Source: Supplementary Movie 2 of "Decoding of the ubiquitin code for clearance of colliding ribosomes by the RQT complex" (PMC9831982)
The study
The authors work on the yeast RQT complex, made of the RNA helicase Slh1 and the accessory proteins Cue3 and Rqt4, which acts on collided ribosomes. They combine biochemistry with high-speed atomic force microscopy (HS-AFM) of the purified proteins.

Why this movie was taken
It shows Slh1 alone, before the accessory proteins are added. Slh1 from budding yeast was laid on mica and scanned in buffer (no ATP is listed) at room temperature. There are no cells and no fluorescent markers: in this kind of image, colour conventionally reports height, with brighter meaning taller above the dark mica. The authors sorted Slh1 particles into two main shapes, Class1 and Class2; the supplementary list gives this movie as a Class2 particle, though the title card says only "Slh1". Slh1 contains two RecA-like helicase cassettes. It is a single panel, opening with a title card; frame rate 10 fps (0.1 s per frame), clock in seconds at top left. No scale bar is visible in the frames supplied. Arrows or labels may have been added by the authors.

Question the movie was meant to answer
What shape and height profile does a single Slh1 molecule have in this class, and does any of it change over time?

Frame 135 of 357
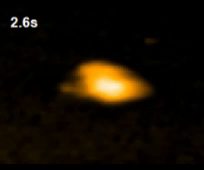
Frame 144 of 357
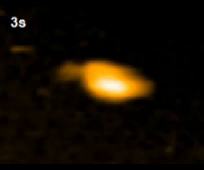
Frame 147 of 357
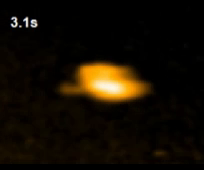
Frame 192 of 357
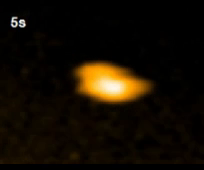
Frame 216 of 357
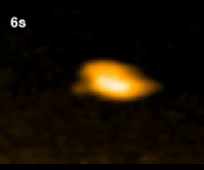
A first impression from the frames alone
Long arm-free spells suggest a distinct, longer-lived drawn-in state. Seen: no clear arm in seven consecutive scans (1.6-2.2 s) and five (4.8-5.2 s), whereas most later absences last one or two. The core end looks squarer at 1.6 and 2 s. Inference: my notes count 84 of about 119 scans with a clear arm. If scans were independent, about 0.02 runs of seven arm-free scans would be expected, so the long spell looks like a separate state rather than chance misses. The five-scan run alone is not convincing. The segment may dock on the core and restrain the helicase, or it may stay lifted off the mica. Later corner bulges give only weak support for docking, because one also appears at 11.8 s with the arm out.

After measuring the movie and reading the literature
Helicase arm may tuck in for half seconds
In one movie of a single yeast Slh1 helicase, its waving N-terminal arm disappears for two spells of five and seven consecutive images, during which one corner of the protein looks filled, as if the arm were drawn in, although a slight tilt of the whole molecule could also contribute.

Slh1 is the helicase of the complex that splits collided ribosomes. The authors saw a small moving region on single Slh1 molecules and showed by deleting residues 3-217 that it is the N terminus. They did not report its timing. The first reader noticed that the arm is missing for seven scans at 1.6-2.2 s and five at 4.8-5.2 s.

Both spells are real: 2 long spells, 12 of 26 arm-hidden scans, of 119 scans in one molecule. Random misses rarely give a seven-scan run at strict cuts (p=0.001-0.004), though a loose cut gives p=0.09. A single hidden state with exponential times is not clearly excluded (p=0.02-0.17; 0.46 at the loose cut). Durations alone therefore do not establish a separate state.

The shape of the core adds evidence. In the long spells the lower-left corner, near the arm's root, is higher than in brief absences (182-186 against 136, AUC 0.93) and unusually steady. A template learned from one spell recognises the other (AUC 0.80-1.0). Blank-corner absences are always single. So there seem to be two ways of being hidden: a blink with a blank corner and a longer spell with a filled one.

Several results cut the other way. Only about 26% of the arm signal reappears at the left end. Total signal does not rise in the first spell, and the corner is just as high when the arm is out. The bulge is not in exactly the same place in the two spells. The core outline is turned by 2-4 degrees in the long spells, and that angle tracks the inner corner. The corner difference survives regression on core shape (AUC 0.83-0.93), but a slight roll of the molecule remains a serious rival.

Movie 1 has one comparable five-scan spell, but its core changes shape at that time. Movie 3, without the segment, shows no comparable arm. No second Class2 molecule was available. Fig. 4 plots Cue3 and Rqt4, not the N terminus.

In the relatives Brr2 and ASCC3, the N-terminal region auto-inhibits the helicase, and in Brr2 it can fold back onto it. A tucked Slh1 arm would be a new case of that kind. What is seen is two long, filled-corner spells in one molecule; that the arm is tucked is inferred, and docking and restraint are untested. The decisive experiment is raw height data from many Class2 particles scored blind, with hidden times split by corner height and core angle.

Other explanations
1. Slight roll or shape change of the core that exposes a corner and hides the arm, about 25%. For: outline turned 2-4 degrees, angle correlates with inner-corner height, top edge lower than in arm-out scans (139-145 against 164, p=0.03). Against: peak, right tip and bright-core angle unchanged, corner difference survives regression. Cause and effect are open, since a tucked arm could itself change the outline.
2. One hidden state with exponential times averaging nearly two scans, about 15%. For: durations alone do not exclude it (p=0.02-0.17; 0.46 at the loose cut). Against: blank and filled hidden scans differ.
3. Chance misses of a freely moving arm, about 10%. Against: p=0.001-0.004 at strict cuts. For: p=0.09 at the loose cut.
4. Tip force or image quality, about 10%. Against: background and core height unchanged and the arm returns within one scan. Force not recorded.
5. Short form stuck to mica beside the core: a sub-reading of the compact state, about 25 of its 40%; topography cannot separate it from docking.
6. Arm lifted off the mica for the whole spell: predicts a blank corner, so unlikely as sole cause of the spells; it suits the brief blinks.

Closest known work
Nearest opened: PMC7608686 (passages). The N-terminal region of human ASCC3, the Slh1 homologue, auto-inhibits its helicase; that of Brr2 can fold back onto the helicase region. Same: an N-terminal region that folds back on, or restrains, a related helicase. Differs: bulk assays and structures, no Slh1, no dwell times.
PMC10076317 (passages): states that N-terminal regions of ASCC3 and SNRNP200 can auto-inhibit.
PMC9938168 (passages): ribosome-bound RQT by cryo-EM; Slh1 N terminus not modelled.
PMC9776203 (passages): HS-AFM of disordered segments switching at rates such as 5.7 and 1.6 per second; same kind and time scale, other proteins.
PMC9723800 (abstract only): N-terminal domain of Twinkle contacts its helicase domain; other helicase.
Left as new: possible half-second compact spells of the Slh1 N terminus in one free molecule.

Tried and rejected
Repeated video frames as the cause of long runs: rejected, the clock advances in every scan. Misregistration: rejected, three registrations agree. Full transfer of arm signal to the corner: rejected, 26% recovered. Core roll as the whole explanation: tested in a check, not rejected; weakened by regression, but the outline is turned. A squarer end only at 1.6 and 2 s: the filled corner holds across both spells, but is common with the arm out, so it informs only among hidden scans. Clean repeat in Movie 1: rejected, core changes shape. The first run-test script returned no output and was rerun.

